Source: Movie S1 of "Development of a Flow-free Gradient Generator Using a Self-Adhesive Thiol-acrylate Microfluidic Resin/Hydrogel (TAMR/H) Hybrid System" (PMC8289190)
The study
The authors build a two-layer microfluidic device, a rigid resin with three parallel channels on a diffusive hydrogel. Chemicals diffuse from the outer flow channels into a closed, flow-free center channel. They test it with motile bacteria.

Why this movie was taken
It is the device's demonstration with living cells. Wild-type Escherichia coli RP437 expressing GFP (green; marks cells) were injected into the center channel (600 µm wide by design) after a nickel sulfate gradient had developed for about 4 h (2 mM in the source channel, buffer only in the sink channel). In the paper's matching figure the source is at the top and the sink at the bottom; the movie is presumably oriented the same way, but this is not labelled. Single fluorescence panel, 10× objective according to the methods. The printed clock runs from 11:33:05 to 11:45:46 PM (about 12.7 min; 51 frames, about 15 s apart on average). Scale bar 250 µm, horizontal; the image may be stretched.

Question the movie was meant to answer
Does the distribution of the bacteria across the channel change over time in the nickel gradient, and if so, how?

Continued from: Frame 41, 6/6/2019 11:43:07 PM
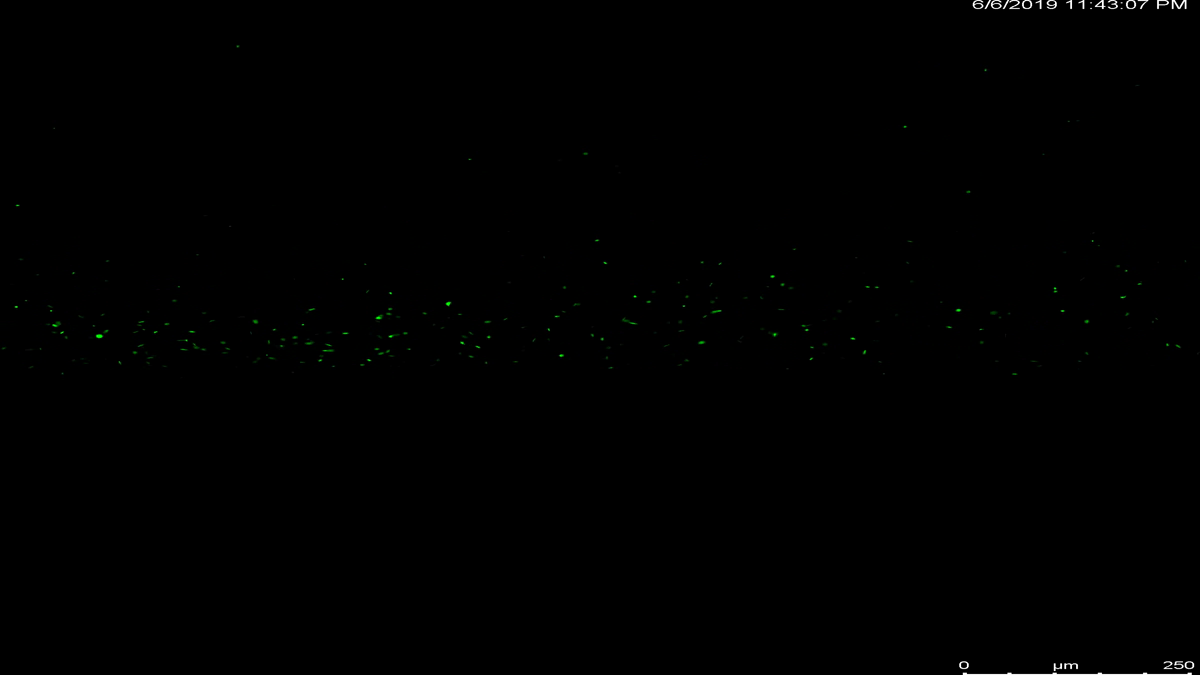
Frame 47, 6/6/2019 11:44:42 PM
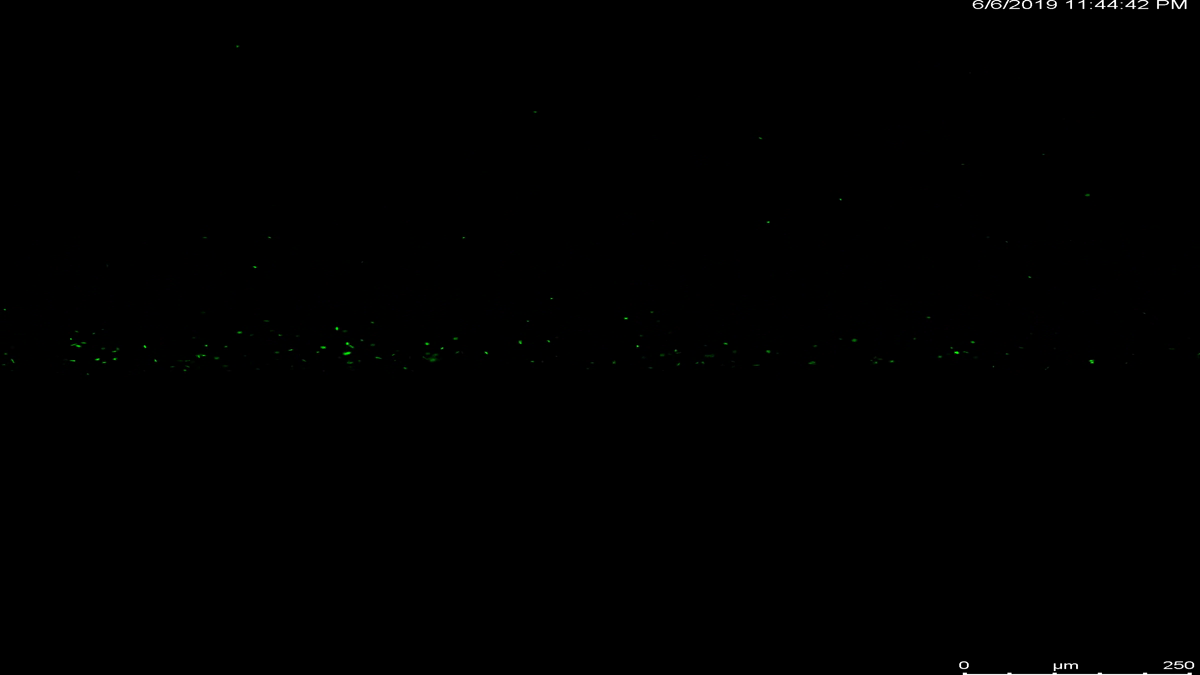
Nickel repulsion has compressed the population further: almost 90% of visible *E. coli* now swim in the sink-side fifth of the channel, and about two-thirds lie within 60 µm of the sink wall. The crowd's edge retreated about 65 µm over 95 seconds, nearly all of it by 11:44:10; the last half minute added little. At the lagging end, cells trailing toward mid-channel thinned gradually over several frames, so the lag was probably a delay, not a lasting difference in nickel.

The cells now form a band beside the sink wall, several times denser than the same strip before the retreat. A dense knot within it broke up within about 16 seconds, so they are probably still swimming, with repulsion narrowing the space they wander through. Stragglers beyond the edge also changed places, apart from the fixed specks.

About 40% fewer cells are visible than at 11:43:07, after holding nearly constant through the main retreat. The remaining cells and the fixed speck at the source wall have kept their brightness, so bleaching is an unlikely cause. Cells may have swum along the channel out of view, to another depth, or into a gap at the wall. Displacement across the channel therefore does not explain all of the thinning.

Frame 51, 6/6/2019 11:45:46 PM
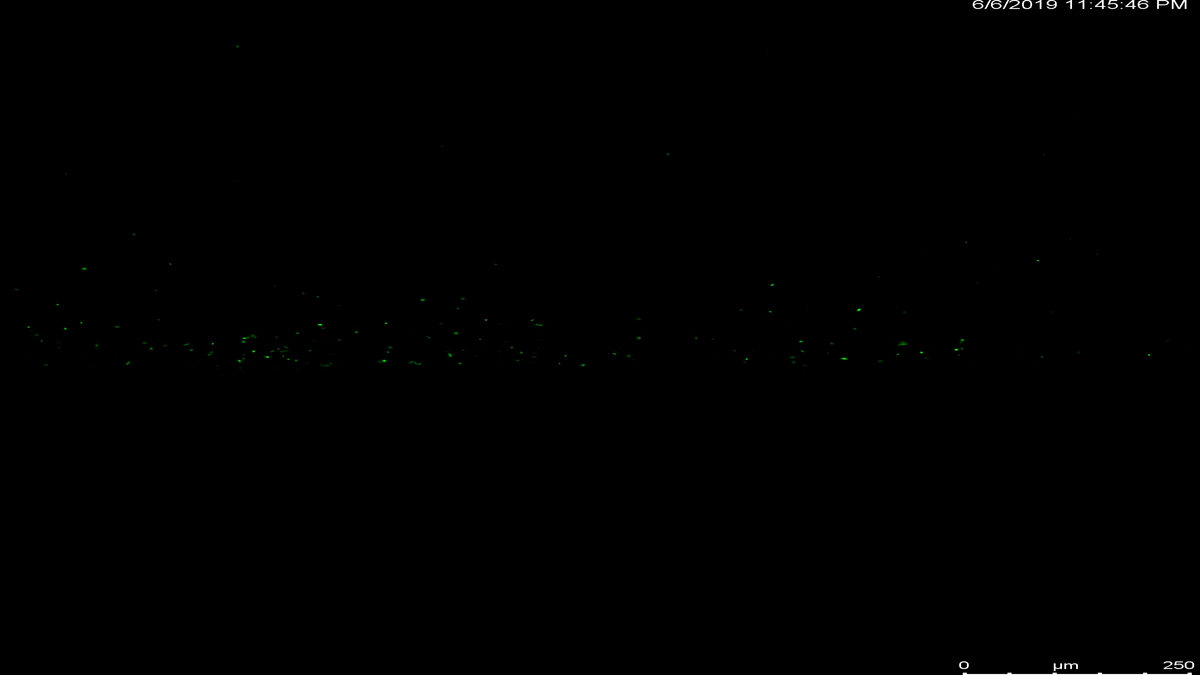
The population has stopped tightening and is probably near a balance between nickel repulsion and random swimming. The band beside the sink wall kept nearly the same depth from 11:44:10 until 16 seconds ago; only in this last frame has it loosened, with cells trailing perhaps 20-30 µm further back. One frame is within scatter, so it may be a fluctuation rather than a weakening bias. Groups within the band keep forming and dispersing, so the cells remain mobile, though still fewer are visible than at 11:44:42.

At balance, density should fall away from the wall over a distance set by effective diffusion divided by drift. Here that distance is roughly 50 µm, and a typical diffusion of about 330 µm²/s (PMC6478840) would imply a drift near 6 µm/s, a rough guess.

Over about 13 minutes, then, the distribution went from nearly even to strongly sink-sided. A delayed, moving edge with evenly spread swimmers beyond it fits repulsion that spreads inward better than one uniform flow, which should pile cells at the wall from the start. The final band alone cannot tell the two apart, and without a nickel-free control the movie cannot prove the cause.

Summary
*E. coli* swims in runs broken by tumbles. In other work, rising nickel, sensed mainly through Tar (PMC4157422), activates CheA; CheY-P then promotes tumbling, so runs toward nickel are cut short and the population drifts away. Here GFP shows cell positions; nickel and individual tumbles are not visible. From the first frame at 11:32:31 to about 11:38:40, cells kept changing places and stayed spread from wall to wall, with only a slight lean from about 11:34:24 (about 28% of cells in the source-side third instead of a third). Marked thinning beside the presumed source wall began around 11:38:54. The sparse zone covered about a fifth of the channel by 11:39:41, a third by 11:40:13 and nearly half by 11:41:00, its edge moving at about 1.3 µm/s and then about 0.9 µm/s. Nearly 90% of visible cells occupied the sink-side two-fifths by 11:42:04 and the sink-side fifth by 11:44:42. The band stopped tightening at about 11:44:10, perhaps because repulsion and random swimming were nearing balance. Cells kept exchanging places throughout, apart from a few specks that appeared and stuck during the movie, so the displaced population was still motile.

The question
Yes, the distribution changes: a nearly even spread becomes strongly sink-sided within 13 minutes, in the direction expected for nickel repulsion if the source is at the top. The movie shows the change clearly. Frames 11:33:05, 11:34:24 and 11:38:06 show the near-even spread, 11:39:41 to 11:41:32 the retreat, and 11:44:42 and 11:45:46 the sink-side band. The number of visible cells stayed near 250-260 during the retreat up to 11:42:04, so cells moved rather than vanished from the source side. It answers the cause only partly. Continued swimming and an edge that moves while cells beyond it stay evenly spread favour chemotaxis over uniform flow, and the steady speck rules out a shifted view. However, the final band, with about two-thirds of cells within 60 µm of the sink wall, could arise from either. The orientation is unlabelled, and there is no nickel-free or non-chemotactic control.

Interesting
The main response began more than six minutes into the recording, then spread as a moving edge with cells fairly even beyond it. Nickel may have been rebuilding after injection and repelling cells above a threshold. The timing is plausible: at the speed measured for copper ions in agarose (PMC8838780), crossing 600 µm takes about eight minutes, though a hydrogel that kept its gradient should refill the channel sooner. Slow cross-channel flow is not excluded. I am confident of the pattern and unsure of the cause. Test it with a nickel indicator, passive beads and *tar* or *cheY* mutants.

Visible cells fell by about half between 11:43:07 and the end, and the band did not gain nearly enough to account for them. The remaining cells kept their brightness, so bleaching is unlikely. Cells may have left along the channel, changed depth, entered a gap at the wall or died. I am fairly sure of the drop, but not why. Test it with depth stacks, a wider view and a viability stain.

A few cells kept appearing on the nickel-rich side. Chance runs probably explain most; weaker sensing in some cells is speculative here, but clonal *E. coli* do vary strongly in chemotactic sensitivity (PMC6478840). Fast tracking with a Tar reporter would test this.

